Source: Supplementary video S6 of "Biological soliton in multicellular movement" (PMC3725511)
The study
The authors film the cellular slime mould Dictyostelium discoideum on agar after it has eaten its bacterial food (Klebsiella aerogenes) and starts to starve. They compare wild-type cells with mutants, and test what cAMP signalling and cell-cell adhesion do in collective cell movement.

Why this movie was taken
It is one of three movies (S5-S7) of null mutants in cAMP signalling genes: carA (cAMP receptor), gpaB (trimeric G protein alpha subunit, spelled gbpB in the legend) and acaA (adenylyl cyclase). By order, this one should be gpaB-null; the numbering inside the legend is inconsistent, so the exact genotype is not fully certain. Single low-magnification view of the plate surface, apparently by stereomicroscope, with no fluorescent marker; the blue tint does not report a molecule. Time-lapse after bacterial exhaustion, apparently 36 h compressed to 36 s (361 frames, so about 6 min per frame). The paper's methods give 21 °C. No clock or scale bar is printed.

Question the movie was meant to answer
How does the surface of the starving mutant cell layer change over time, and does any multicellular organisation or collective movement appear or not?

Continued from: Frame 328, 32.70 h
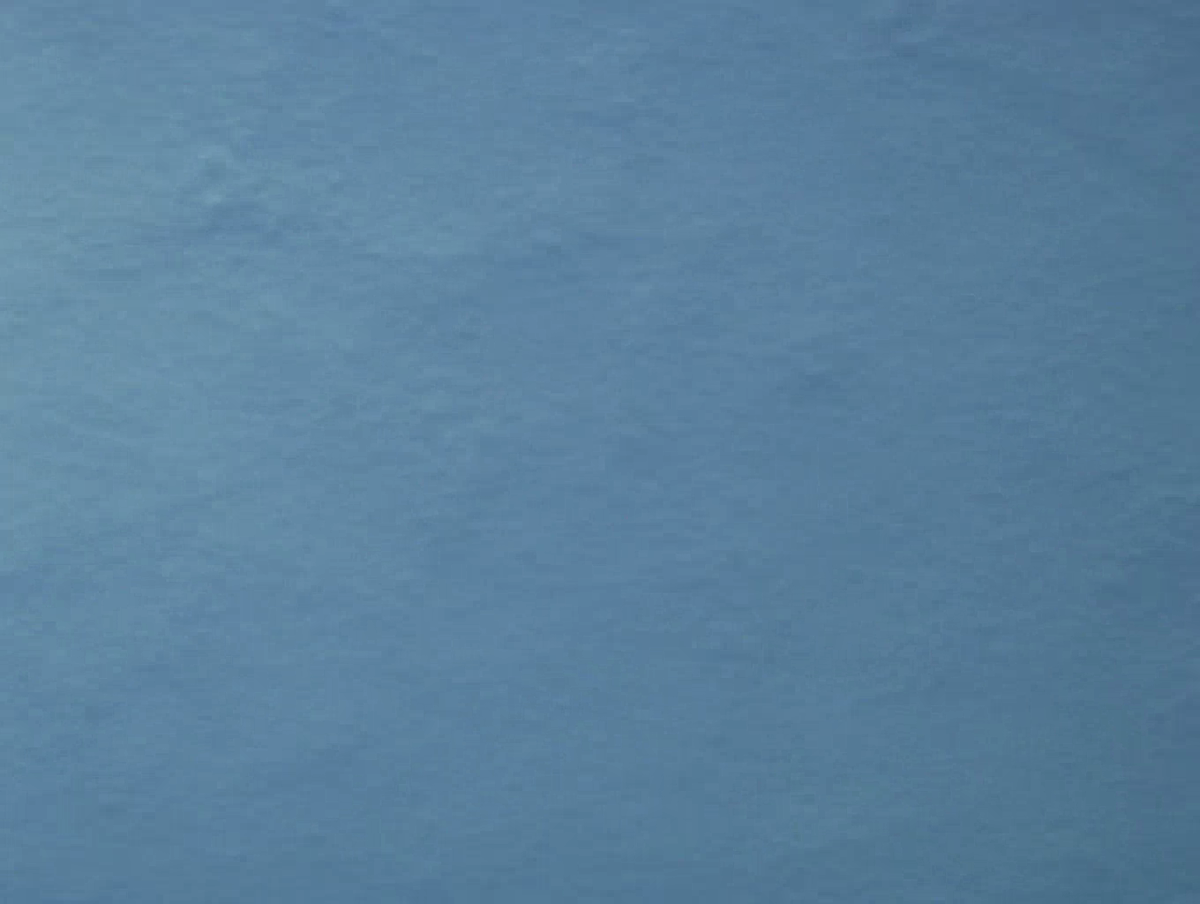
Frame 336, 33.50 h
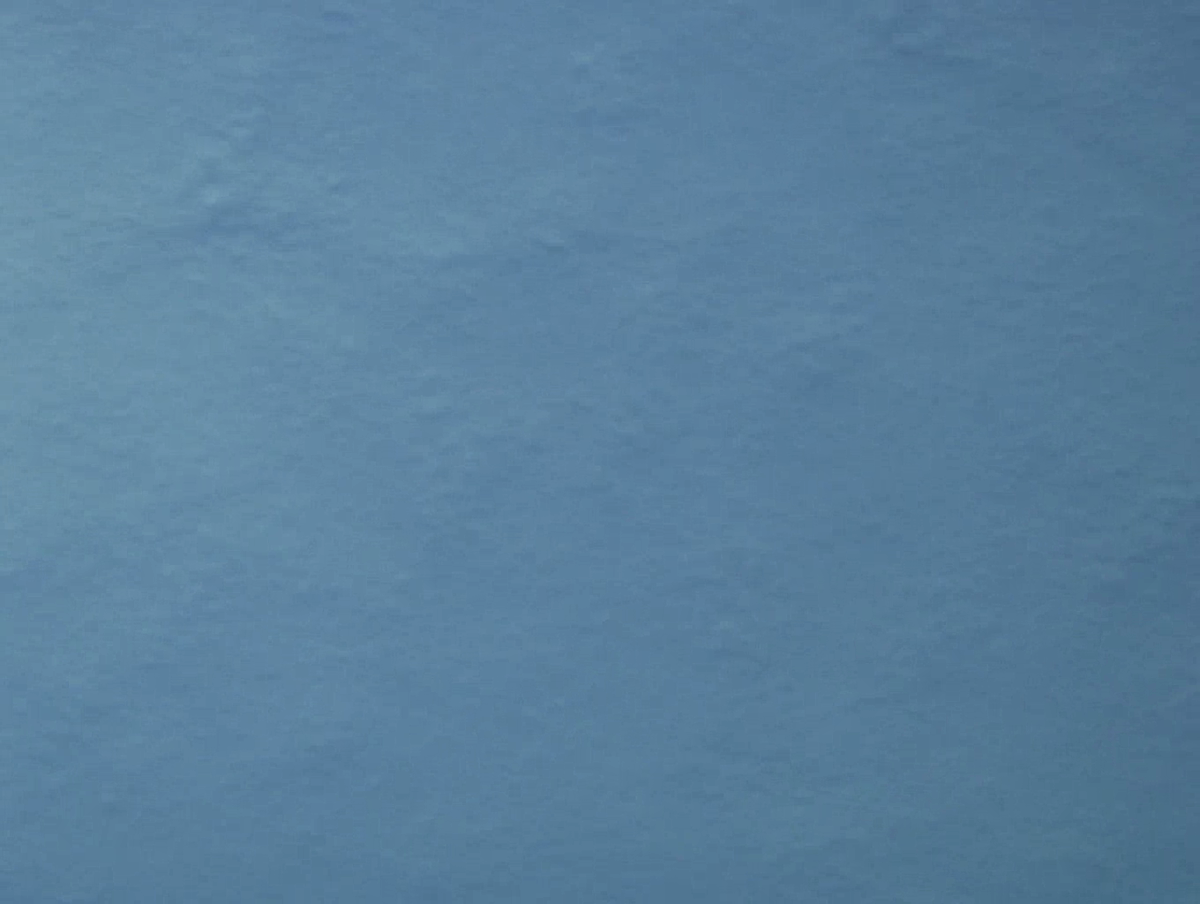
The starving cells stay ungathered over these 48 minutes: the carpet remains continuous, the main hollows hold their places, and no mound, stream or moving ridge forms. The knot beside the uppermost hollow persists. The small bumps around it look somewhat sharper and differently arranged by 33.5 h, but they neither merge nor draw in the surrounding layer. Local crawling could shift them, and the fine relief elsewhere is reworked too, but no single cell can be followed.

A knot that lasts without growing is what I would expect if dense packing carries no lasting recruiting signal. Even if these cells leak some cAMP, secreted phosphodiesterase, which wild-type cells use to clear cAMP between pulses, would probably break it down, and without Gα2 neighbours could neither follow nor renew it. A bump in the agar could look the same. Adding bacteria could test whether these cells are still alive and able to feed and grow.

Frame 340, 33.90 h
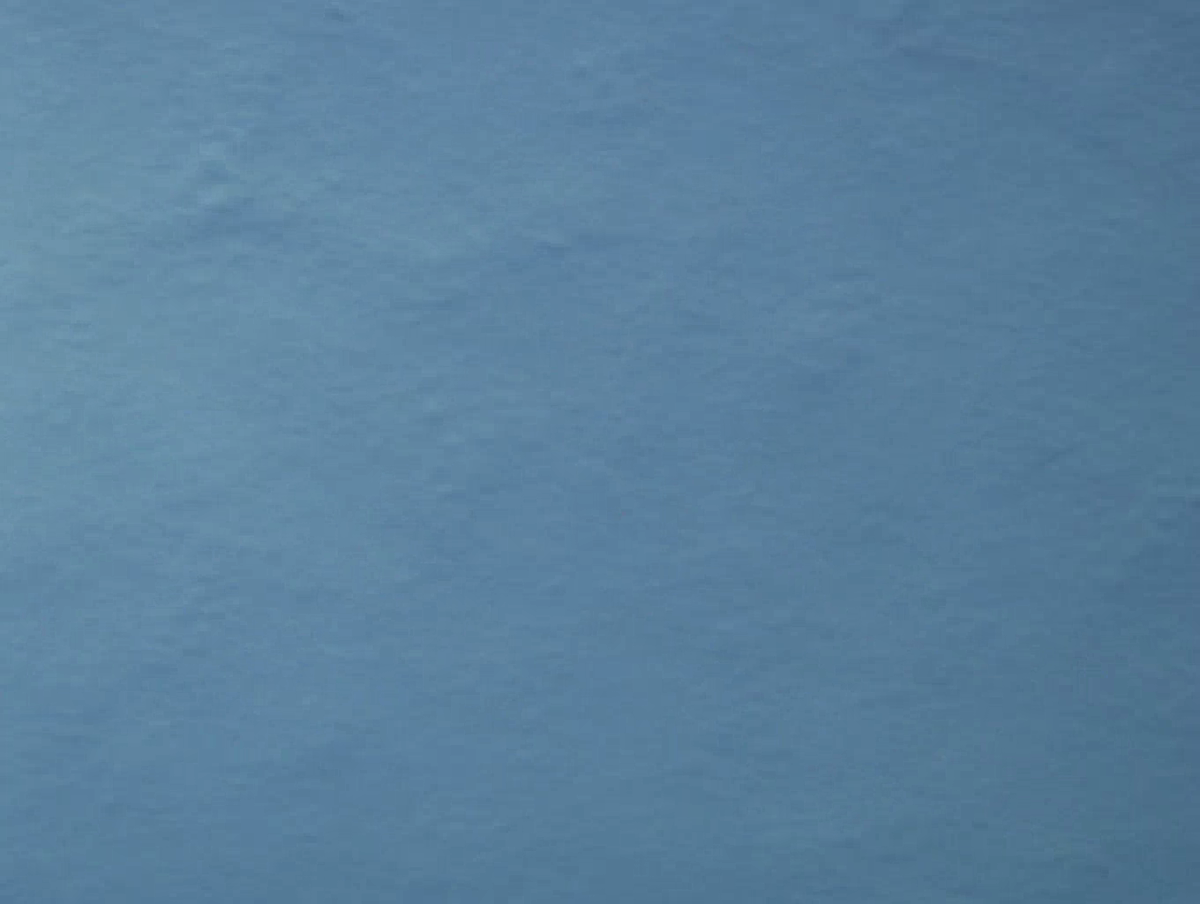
The starving cells did not visibly reorganise in these 24 minutes. The knot beside the uppermost hollow keeps its place without growing, the surrounding carpet stays continuous, and no mound, stream or moving ridge forms. Its small bumps have softened again, so their sharper look at 33.5 h was probably not a lasting rearrangement.

The whole layer brightens by about 8% at 33.6 h and dims again in the next frame. A video refresh is due then too, but similar one-frame brightenings came at 29.6 and 32.5 h, when none was due, so a change in lighting is the likelier cause. In other work, wild-type cells do change how they scatter light as a cAMP wave passes, because they briefly round up and then elongate toward the source. That shape response needs cAMP signalling through Gα2, and it appears as bands or spirals, not a uniform change. At about 300 µm per minute a wave would cover nearly 2 mm between frames, so I would not rely on seeing it travel. The lack of banding and the irregular timing are the better evidence against one.

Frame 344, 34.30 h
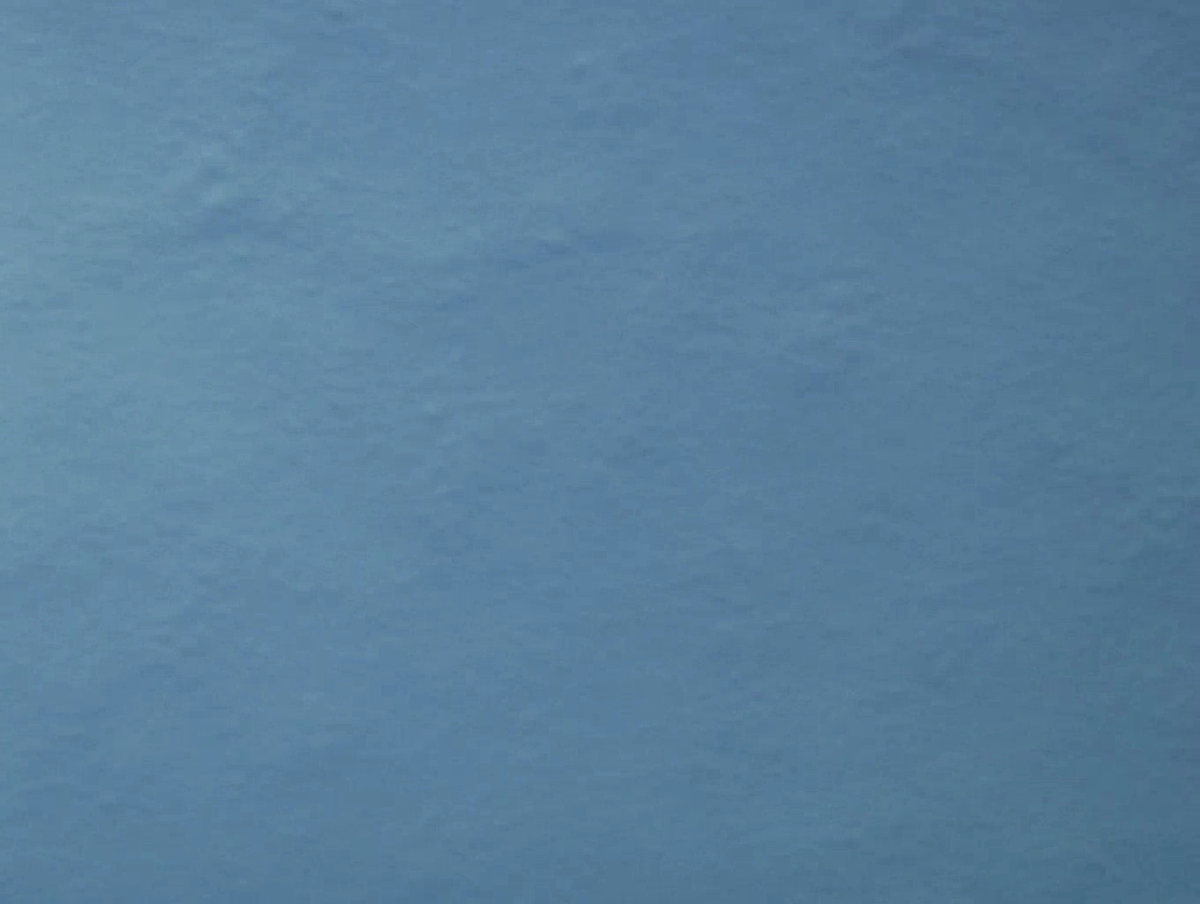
The starving cells did not visibly reorganise in these 24 minutes. The knot beside the uppermost hollow keeps its place and size, the carpet around it stays continuous, and no mound, stream or moving ridge forms. Even where the fine relief changes most, toward the layer's lower edge, small bumps sharpen and fade without a shared direction or joining up. That fits local, undirected crawling and shows no gathering, though single cells are not resolved.

Mixing these cells with labelled wild-type cells could test whether they lack the signal or the ability to respond to it. In other work, adenylyl cyclase-null cells can join wild-type aggregates, because their neighbours supply the cAMP pulses and their own receptor and Gα2 still work. Gα2-null cells should mostly be left behind, since they cannot read those pulses. Labelled cells carried into wild-type streams would therefore argue against the likely genotype, whereas this pure layer looks the same either way.

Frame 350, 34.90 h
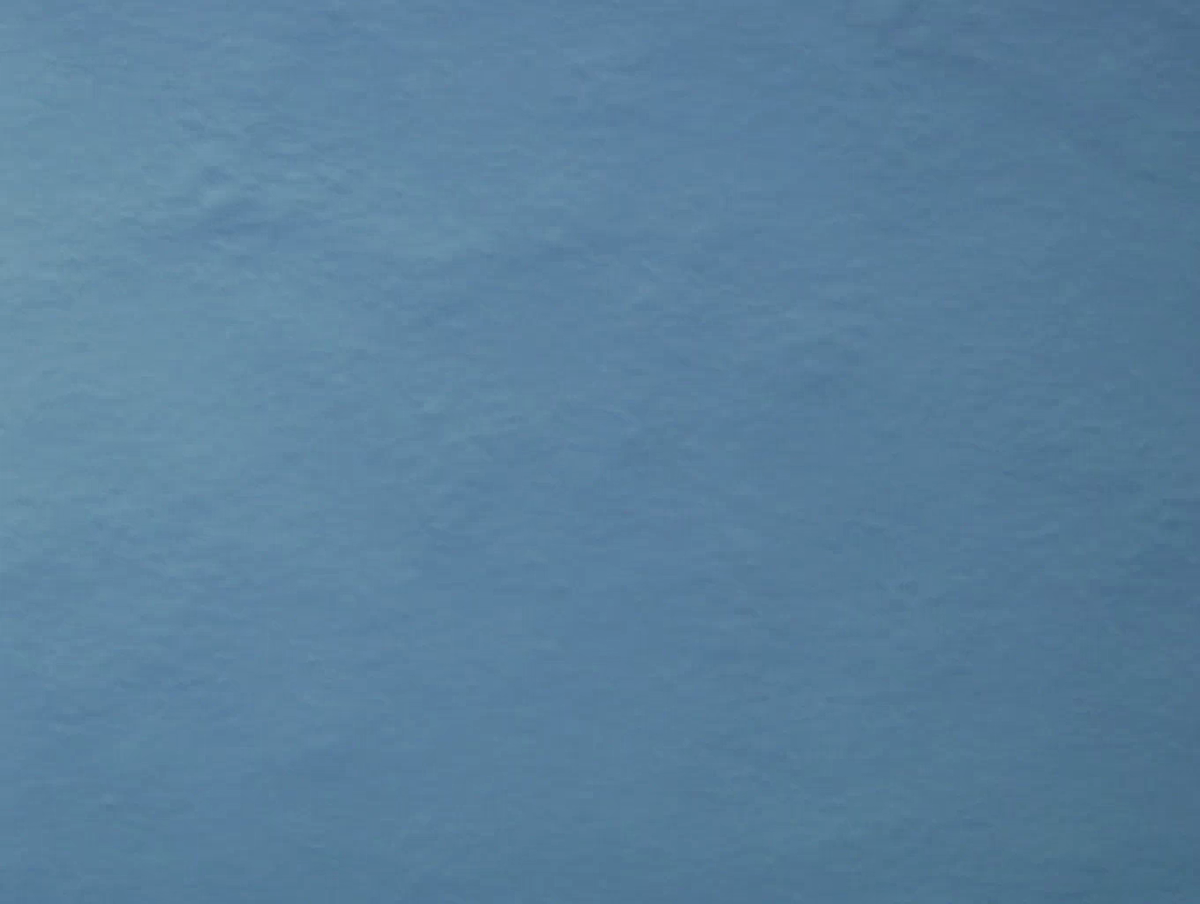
The starving cells did not visibly reorganise over these 36 minutes. The knot beside the uppermost hollow keeps its place without growing or drawing in neighbours, and no mound, stream or moving ridge forms. The trough between the knot and the centre looks fainter by 34.9 h, but the fine relief resets everywhere at 34.8 h, when the video refresh is due, so I would not read this as cells filling it.

The cells may not be wholly blind to cAMP. In other work, some events at the cAMP receptor, such as its own phosphorylation, do not need G proteins (PMC10865387). Whether calcium entry is another is less settled: cells without the Gβ partner gave no calcium response to cAMP, though perhaps because they had not developed far enough to make the receptors (PMC13696953). Chemotaxis and relay instead need signalling through Gα2 and Gβγ, which activates Ras, PI3K and adenylyl cyclase. If the likely genotype is right, any residual receptor signalling is not enough to gather this layer.

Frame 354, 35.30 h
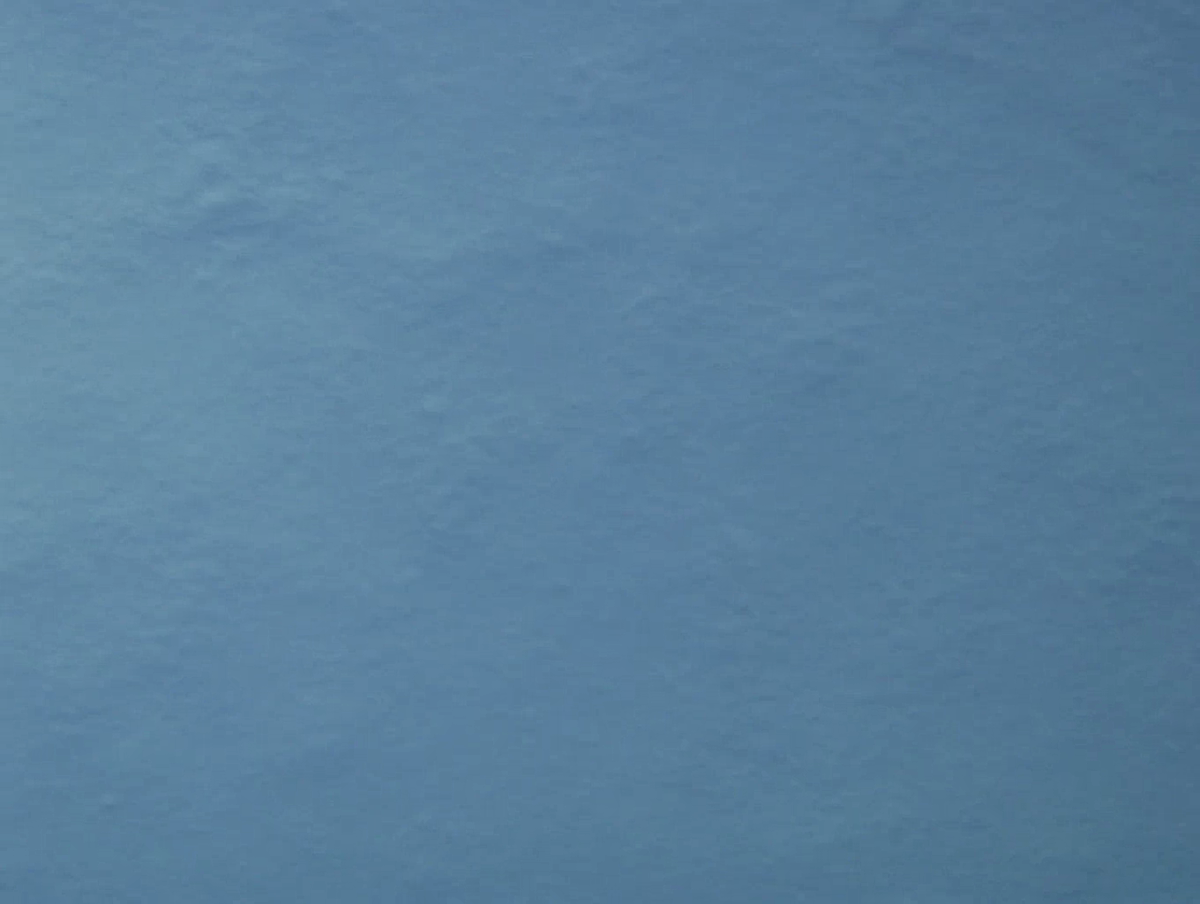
The starving cells did not visibly reorganise over these 24 minutes. The knot beside the uppermost hollow keeps its place and the arrangement of its bumps, and no mound, stream or moving ridge forms. The trough between the knot and the centre is still visible at 35.3 h, which supports reading its fainter look at 34.9 h as a video effect.

The knot's persistence also argues against a slowly maturing mound. In wild-type development, a mound usually rounds up and raises a tip within a few hours, as prestalk cells sort to its top, probably guided by both cAMP and differences in adhesion. This knot has stood in place for about 15 h, since roughly 20 h, without rounding up, rising or forming a tip. That fits cells that never entered the mound stage; whether it is a cell clump or a bump exposed as the layer thinned, its shape cannot tell. Flatness at this age shows failed morphogenesis, but does not measure whether the cells are still alive.

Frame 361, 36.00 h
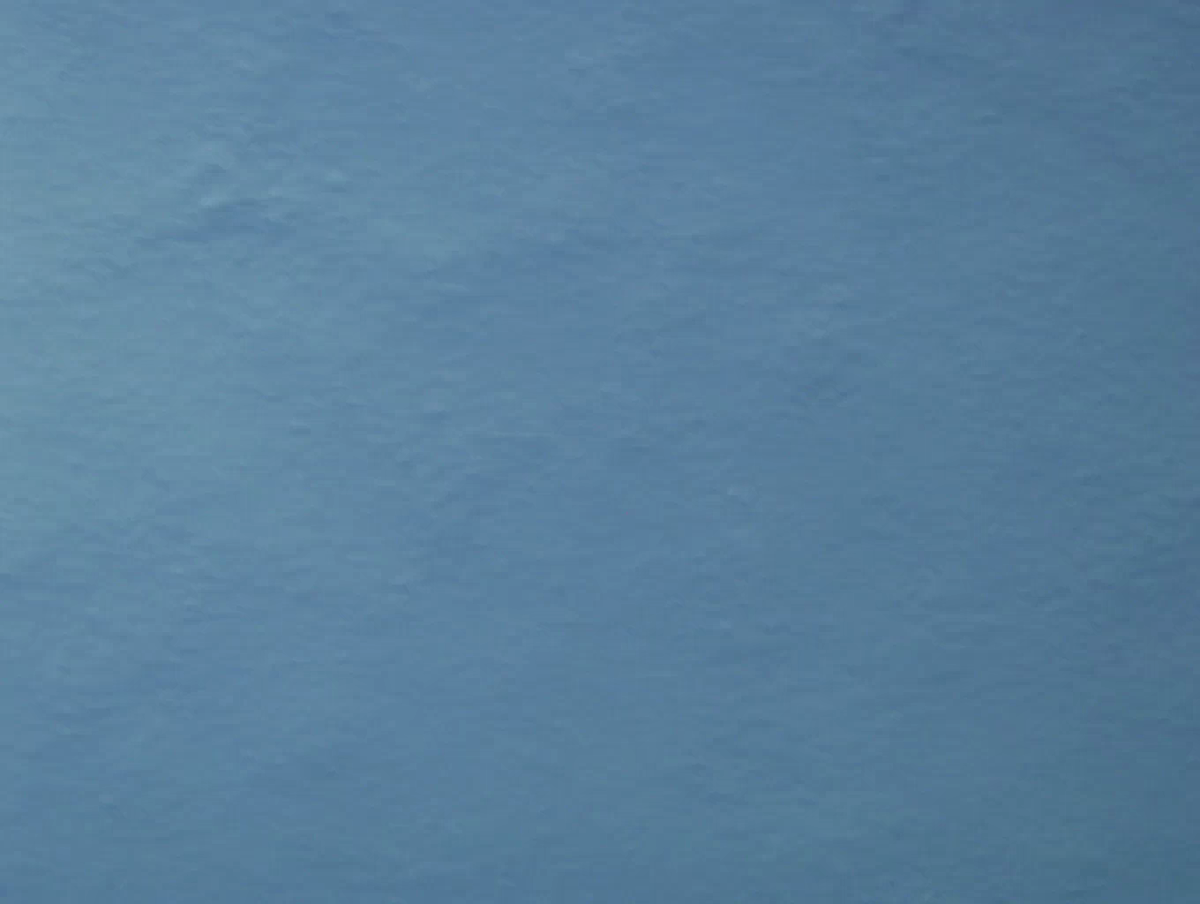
The starving cells end the movie as they began, in a continuous carpet without visible multicellular organisation. During these last 42 minutes the knot beside the uppermost hollow holds its place, and no mound, stream or moving ridge forms. The field brightens for one frame at 35.4 h, probably from the lighting. The fine relief otherwise changes gradually until 36.0 h, then changes everywhere when the video refresh is due, so it does not show a late burst of crawling.

Over 36 h, the lasting changes were a slow levelling that halved the fine relief and took away about two thirds of the medium relief, and one small knot from about 20 h. Neither needs coordinated movement. The movie therefore supports a need for cAMP signalling in collective movement, but not how directly it acts: cells without Gα2 probably lose guidance, relay and the signal that boosts adhesion genes together. Driving csA or TgrB1/TgrC1 from a cAMP-independent promoter could test whether restored adhesion lets them move as a group. Genotype, single-cell motility and survival remain unproven here.

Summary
The starving Dictyostelium cells levelled their carpet slowly but never built anything multicellular. In wild-type cells, starvation switches on a cAMP relay: cAMP binds cAR1, which acts through Gα2 to steer crawling and, with adenylyl cyclase, to release more cAMP. The relay gathers cells into streams and mounds and boosts adhesion genes (PMC5055082). Here one link is missing, most likely Gα2, so a chance cluster should neither recruit neighbours nor be followed.

The deepest hollow lost about half its contrast by about 5.5 h, held steady to about 16 h, then faded slowly. The layer as a whole levelled more gradually: by 36 h its fine relief had halved and its medium relief had fallen by about two thirds. This could come from undirected crawling, drying or settling. Throughout, the finest bumps were also reworked within about an hour, with no shared direction. No centre, stream or mound ever appeared. In the paper's wild-type movie, streams form by about 3 h after filming starts, and fruiting bodies are finished by about 19 h. A small knot of bumps arose beside the uppermost hollow at about 20 h and lasted to the end without maturing.

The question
The movie answers clearly at the scale it resolves: the mutant layer smooths over time, and no multicellular organisation or collective movement appears. The same kind of comparison picks out streams in the wild-type movie and moving ridges in the paper's non-chemotactic KI-5 mutant, but here it shows only a steady decline. The other two cAMP mutants in the paper stay equally flat. The brief brightenings at 29.6, 32.5, 33.6 and 35.4 h affect the whole field for about one frame each. They do not follow the 1.2 h video refresh, so they are probably lighting changes rather than cAMP waves.

It answers only partly why. The genotype is not fully certain, and single-cell crawling, clumps of a few cells and survival are not resolved. Lost guidance, relay and adhesion cannot be separated.

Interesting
First, the fine relief changes far more between frames than bare agar late in the wild-type movie, even at equal contrast, and still does so in the final hours. Cells are probably crawling locally without direction. Confidence is moderate that the change is real and lower that it is crawling. It may slow somewhat late, with low confidence. The steadier late bands in the kymograph mostly reflect the knot, which that line crosses. Tracking sparsely labelled cells, with a viability stain, would test it.

Second, the knot became distinct while the rest of the layer faded, so it is not simply relief left from the start. It could be a small, contact-held clump, or a bump exposed as the layer thinned. Confidence is moderate that it is new, and low that it is cellular. High-magnification imaging and csA or TgrB1/TgrC1 staining would help.

Third, the hollow fades fastest early on, perhaps because recently fed cells spread into thin places. I am fairly sure of the fading but not of its cause. Cell-free agar and actin-inhibited layers, filmed alongside, would separate crawling from drying.

